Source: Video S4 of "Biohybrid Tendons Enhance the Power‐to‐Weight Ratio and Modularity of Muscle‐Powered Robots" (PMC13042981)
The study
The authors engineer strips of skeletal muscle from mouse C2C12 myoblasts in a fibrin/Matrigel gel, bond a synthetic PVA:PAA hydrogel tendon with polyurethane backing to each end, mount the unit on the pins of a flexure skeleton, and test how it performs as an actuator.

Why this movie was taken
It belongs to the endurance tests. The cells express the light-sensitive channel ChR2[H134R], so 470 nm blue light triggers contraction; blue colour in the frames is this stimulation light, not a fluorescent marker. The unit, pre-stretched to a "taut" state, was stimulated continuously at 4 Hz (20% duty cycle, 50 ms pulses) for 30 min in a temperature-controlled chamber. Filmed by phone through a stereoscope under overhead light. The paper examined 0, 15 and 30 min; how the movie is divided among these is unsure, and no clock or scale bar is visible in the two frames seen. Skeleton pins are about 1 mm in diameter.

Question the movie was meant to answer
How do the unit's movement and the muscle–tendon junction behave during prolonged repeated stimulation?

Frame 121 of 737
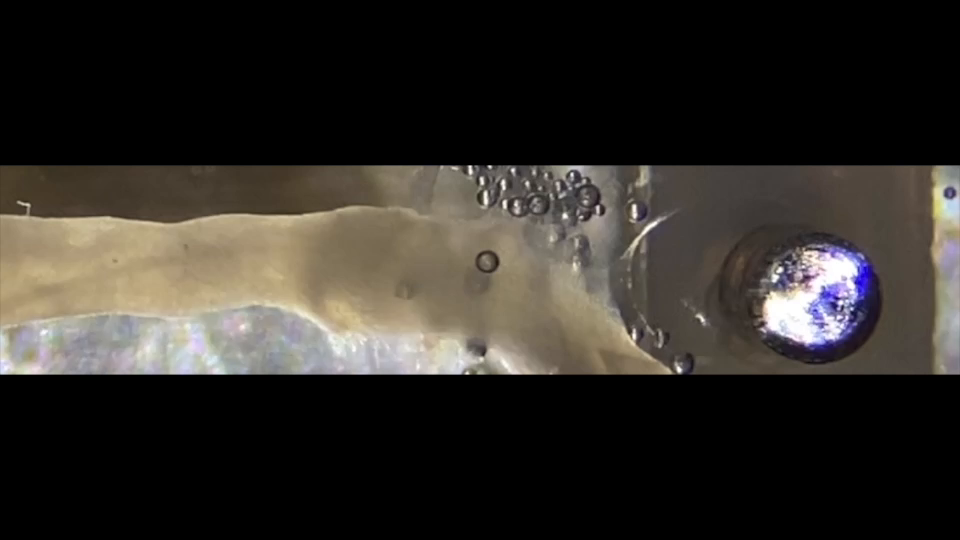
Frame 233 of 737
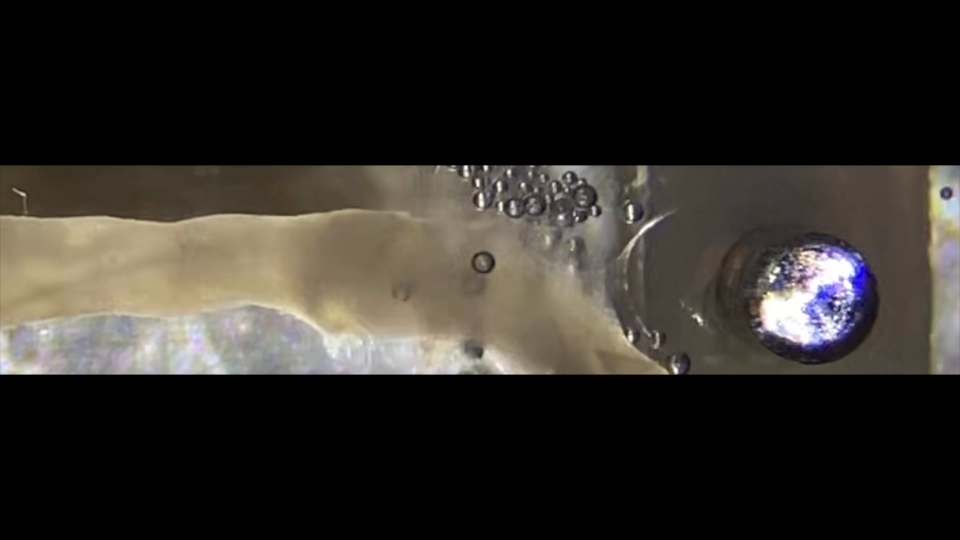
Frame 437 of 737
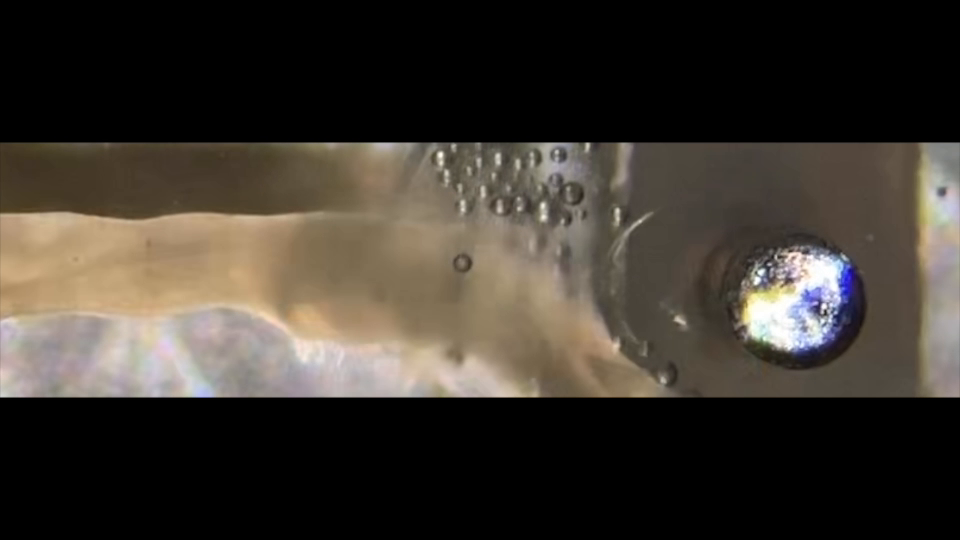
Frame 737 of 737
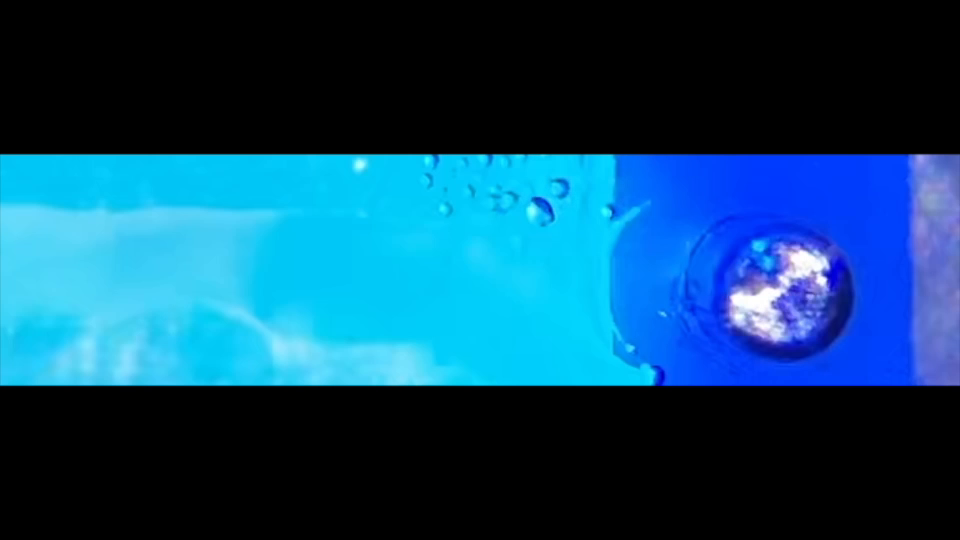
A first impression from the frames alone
Stroke nearly disappears while muscle end and pin lose motion together, so failure appears upstream of the bond. Seen and measured in the notes: pin stroke falls from about 8% of pin diameter to about 1% at 15 min and below about 0.3% at 30 min while pulses continue. The muscle end falls from about 13% to under 2% to a trace of about 0.2%. The muscle end still leads the pin at 15 min, and shoulder-to-pin spacing stays within about 1% after correction for magnification. A bond that softened or slipped should raise the ratio of muscle-end to pin travel, and no large rise is seen. That ratio could therefore serve as a junction gauge that does not depend on how hard the muscle pulls. Inference: the myotubes or their light response fail first. Small motions at 15 min make the ratio imprecise, and at 30 min it cannot be read.

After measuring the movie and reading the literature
Tiring muscle, not its glue, stops moving
In one filmed muscle strip with artificial tendons, flashed four times a second for half an hour, the muscle itself stops shortening and its end loses movement along with the pin it pulls, so most of the loss comes from a weaker muscle and not from a loosened bond, as the authors already concluded.

Two tests the claim would need could not be run: passive pulling of the rested and tired unit, and tracking of the opposite junction, which is out of frame. The claim therefore covers one unit and one visible junction.

The question is which link gives out when an optogenetic muscle strip is driven at 4 Hz for half an hour. If bond or tendon softened, a still-strong muscle would go on shortening while the pin stopped. If the muscle weakened, its body, its end and the pin should fade together.

They fade together. The pin moves more than 1 px in 12 of 12 pulses at 0 min, 7 of 10 at 15 min and 0 of 16 at 30 min; the shoulder in 12 of 12, 9 of 10 and 0 of 16. By 15 min pin amplitude is 0.14 of its start (95% 0.10-0.19) and shoulder amplitude 0.12 (0.11-0.14). Shortening within the visible half of the muscle falls from 3.67 to 0.44 to 0.14 px, and a 1 px motion injected into the 30-min frames is recovered. The first reader's mid-muscle refutation therefore fails, and an off-screen junction failure becomes unlikely too.

The travel ratio is a weaker witness. At 15 min two of four sites rise (hydrogel edge 1.33 to 1.63; bubble 1.36 to 1.62) and two fall (shoulder 1.57 to 1.32; gel bubbles 1.30 to 1.21), with wide intervals and smaller values after subtracting the 30-min residue. The muscle side also leads the pin slightly more. A moderate junction change is open. A large one is not: by the paper's spring model, softening alone would need a ratio near 4.4. Spacing held within 1% was not confirmed.

So loss of muscle shortening is about 90% likely as the main cause in this unit. What failed inside the muscle, contraction machinery, energy, or light channel, is untested.

The source paper already says this. It reports the decline, no delamination, and fatigue likely tied to muscle endurance and not the interface; Fig 4B shows about 13% at 15 min and none at 30. What is added is direct kinematics, since the authors tracked only the pin or gripper arm. The nearest other paper opened, PMC12266124, maps motion in bioprinted units, without such a fatigue ratio in the passages read.

One by-product: when fresh, this unit's hydrogel end outruns the pin by 30%, against 0.3% in the model. Other movies are mixed and the cause is open.

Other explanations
1. Visible bond softens or slips: muscle should keep shortening and the ratio climb several-fold. Neither seen. Main cause about 3%; minor contributor about 20%.
2. Off-screen left junction fails: this would leave the right-hand ratio unchanged, so the ratio is blind to it. But the muscle would go on shortening, and local shortening in the visible half falls to about 0.12 of its start by 15 min. About 3%; the junction itself was not seen. The paper reports no delamination.
3. Hydrogel-to-pin link loosens: hydrogel/pin 1.33 to 1.63 raw, 1.40 corrected, but 1.30 to 1.21 at the other gel site. A small change is open; as main cause about 3%.
4. Light-side or opsin failure rather than contractile fatigue: flashes persist, but intensity at the tissue and membrane response are unmeasured. Open; still in the muscle, upstream of the bond.
5. Imaging artefact (drift after frame 440, exposure recovery, dropped blue frames): affects values below about 0.5 px, not a fall from 9.5 to about 1.5 px peak-to-peak.

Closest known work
PMC13042981 (source, opened in part): same decline, same conclusion. It tracks the pin and argues by comparison with earlier muscle-only data; what is left as new is direct tracking of muscle, hydrogel and pin in one unit.
PMC12266124 (opened, passages; nearest other paper): bioprinted muscle-tendon units with optical flow and anchor motion under electrical stimulation; in the passages read, no junction travel ratio through fatigue.
PMC13247415 (opened, one passage): optogenetic engineered muscle; suggests 10 Hz may fatigue muscle faster; no tendon.
PMC9287240 and PMC5519157 (abstracts only): tracking junction or tendon displacement is established in human and animal tendon work.
Ref 45 of the source was not found by search, so its fatigue data are known only through the source.

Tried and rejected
Two tracking runs timed out. Blue-lit frames were dropped. Peak-to-peak ratios at 15 min were rejected as noise-biased for first-harmonic fits with block bootstrap. First mid-muscle tracking was too noisy at 15 and 30 min; larger patches and an injected-motion control replaced it. The raw rise of hydrogel/pin to 1.63 and the roughly 10 ms lead at 15 min were not accepted as findings. The ratio is not fully independent of pull: measured from rest at 0 min it varies with amplitude (shoulder 1.63-1.89, hydrogel 1.36-1.48). Automatic scale matching was too inconsistent to test 1% spacing.

